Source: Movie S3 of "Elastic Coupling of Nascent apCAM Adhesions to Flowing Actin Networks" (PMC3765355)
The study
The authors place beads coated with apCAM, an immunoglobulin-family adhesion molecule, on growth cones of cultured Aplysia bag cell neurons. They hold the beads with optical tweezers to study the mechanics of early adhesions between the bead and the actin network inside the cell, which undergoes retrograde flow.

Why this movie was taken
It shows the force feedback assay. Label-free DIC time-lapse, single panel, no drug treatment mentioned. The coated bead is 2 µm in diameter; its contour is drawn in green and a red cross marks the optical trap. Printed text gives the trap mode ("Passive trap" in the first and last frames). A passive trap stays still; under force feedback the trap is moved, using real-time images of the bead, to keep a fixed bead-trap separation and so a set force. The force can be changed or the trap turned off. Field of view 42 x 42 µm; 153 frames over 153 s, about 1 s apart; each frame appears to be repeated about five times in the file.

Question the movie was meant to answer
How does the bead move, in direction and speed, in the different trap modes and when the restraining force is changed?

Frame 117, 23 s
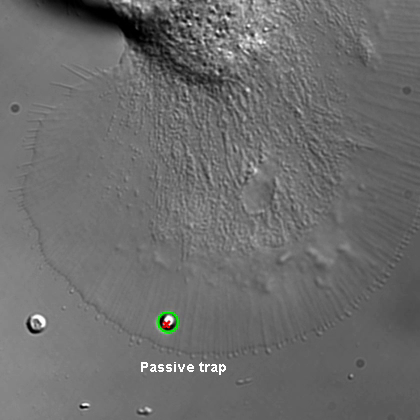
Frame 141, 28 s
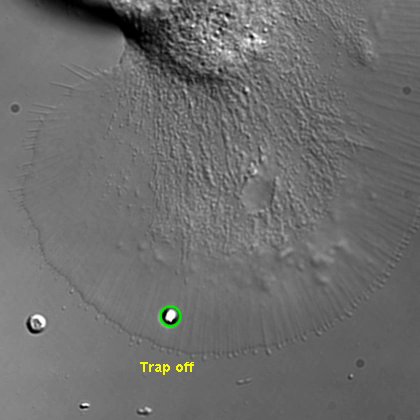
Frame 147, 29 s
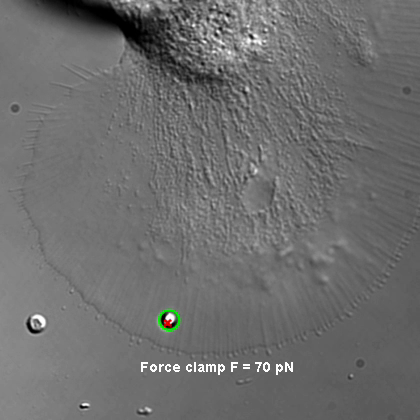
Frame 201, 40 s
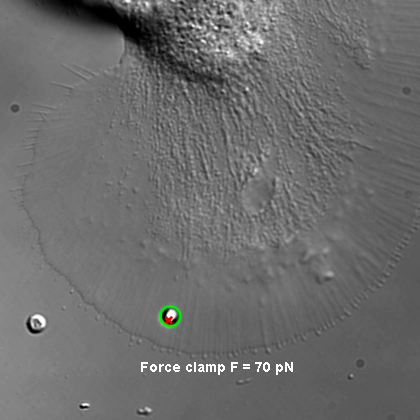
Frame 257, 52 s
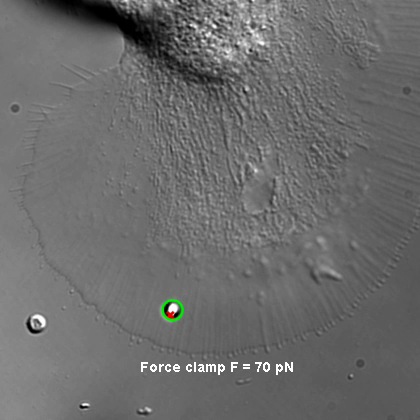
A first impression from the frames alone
Early linkage recoils and restretches like a soft spring, then appears stiffer within about 20 s. Seen: turning the trap off gives an inward jump of about 0.5 µm within about a second, and restoring load reverses about 0.4 µm of it. Later steps between 70 and 23 pN shift the bead by only about 0.15 µm beyond flow. Inference: stiffness perhaps rises from at most 0.2 to about 0.3–0.4 pN/nm, which could reflect recruitment of more receptor–actin links. The printed force is uncertain in the first clamp, because the bead–trap separation is smaller than in later 70 pN periods. That lower force would make the early link softer still. Bead rolling or a membrane tether could also contribute to the first jump, and one sequence cannot separate ageing from history or step-size effects.

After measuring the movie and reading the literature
Bead linkage recoil is real; ageing is unproven
In one recorded release, a bead tied to a nerve growth cone's moving actin sprang back about 0.4 µm when its laser trap was switched off and was restretched on reloading; its smaller later steps fit a link that is softer at low force, as the source paper already plots, though some change with time or loading history is not excluded.

The test that would decide this, equal small force steps early and late in one adhesion, is not in any movie, so ageing can be neither shown nor excluded. The rest is one bead and one sequence.

Seen: the bead lags inward-flowing actin while trapped. When the trap is switched off at 28 s it jumps 0.49 µm, about 0.43 µm beyond flow. Reloading pulls it back 0.46 µm by 31 s. Later steps are smaller: 0.14-0.22 µm for 70→23 pN and 0.12-0.17 µm for 23→70 pN. The first observation stands.

The simplest explanation is that the jump and the steps cover different forces. The jump takes the link to zero; the steps stop at 23 pN. During the first passive loading, tangent stiffness rises from about 0.06 to 0.27 pN/nm before release. If the link had been a linear spring of that final stiffness, it would have recoiled 0.19-0.31 µm; it recoiled 0.43-0.44. A soft part was therefore still present, for flow up to 0.060 µm/s; at 0.065 the test no longer decides.

Measurements against this reading: compared over the same bead-trap separation, the 70→23 step is 1.0-2.2 times as stiff as the first loading, and the 23→second 70 step about 2.5 times. That second clamp sits at wider separation (0.56 against 0.43 µm), outside the range of the first loading, and its true force is uncertain: masked and unmasked measurements disagree on which clamp is mislabelled. Reload also exceeds unload by about 0.15 µm, which suggests creep. Part of the late stiffness may thus be age or history; I put that at about 20% as the main cause.

Other movies help little. In S2 the recoil recurs and pull-backs vary about twofold over 1370 s with no steady stiffening, but strong pulls may reset the link. Five of five holds ending beyond 0.2 µm crept faster late, a coarse and selected sample. In S6 one of four beads clearly escaped to the central domain, too fast for a stiffness estimate.

The paper already reports the main biology: reversible unload and reload (Fig 4A, C), stiffness rising from 25 to 165 pN/µm (Fig 4F), rolling as the likely cause (Figs 5, S6) and little effect of 5-20 s holds (Fig S1). It says reinforcement was not directly tested. Rolling in this bead is untested. What is left as new is a hint, not a finding.

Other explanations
1. Ageing, recruitment or loading history stiffens the link within about 20 s. For: the step comparisons above, in 2 of 2 steps at flow 0.055-0.060 µm/s. Against: Fig S1, little change in jump size for 5, 10 and 20 s holds; in S2, reloads at similar separation (mostly 0.93-1.0 µm) over 1370 s vary about twofold (0.5-1.1 µm) without a steady fall. Both are weak: the authors say strong pull-backs may break links and mask reinforcement. About 20% as the main cause.
2. Slip, creep or rebinding at reload. For: reload exceeds unload by about 0.15 µm. Against: the bead keeps near flow speed under both clamps; Fig 4C shows reversibility. About 5%.
3. Membrane bending or tether. The paper limits bending to about 0.16 pN; a tether was not tested here. About 3%.
4. Force-label or overlay error. The separation differs 1.3-fold between the two 70 pN clamps; it can distort stiffness but not create the recoil. About 2%.

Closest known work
PMC3765355 (source, opened): recoil, reversible reload and force-dependent stiffness are all there; left over is only the untested early-versus-late comparison in one adhesion.
PMC3556026 (nearest other paper, opened at passages): fibronectin beads in passive traps, force reinforcement over minutes with 4.5 µm but not 3 µm beads; different receptor, measures force build-up, not step stiffness.
PMC5299216, PMC6946565 and PMC8270983: abstract openings only.
Choquet et al., cited by the source: not opened.

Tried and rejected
- Unmasked red-cross centroid and bounding box: biased where the green ring hides an arm; both results reported.
- Kymograph flow: several lanes lock on static texture, so only a rough 0.045-0.065 µm/s.
- S2 jump against time: rho 0.19, p 0.43, but the error is near 0.3 µm and several jumps are negative; a weak null.
- S6 as a second passive loading: uninformative.
- My earlier verdict that ageing is unsupported rested on stiffness preceding the jump; weakened because force and time are confounded there and a check went partly against it.
- S1, S4 and S5 not opened; captions show no force steps.

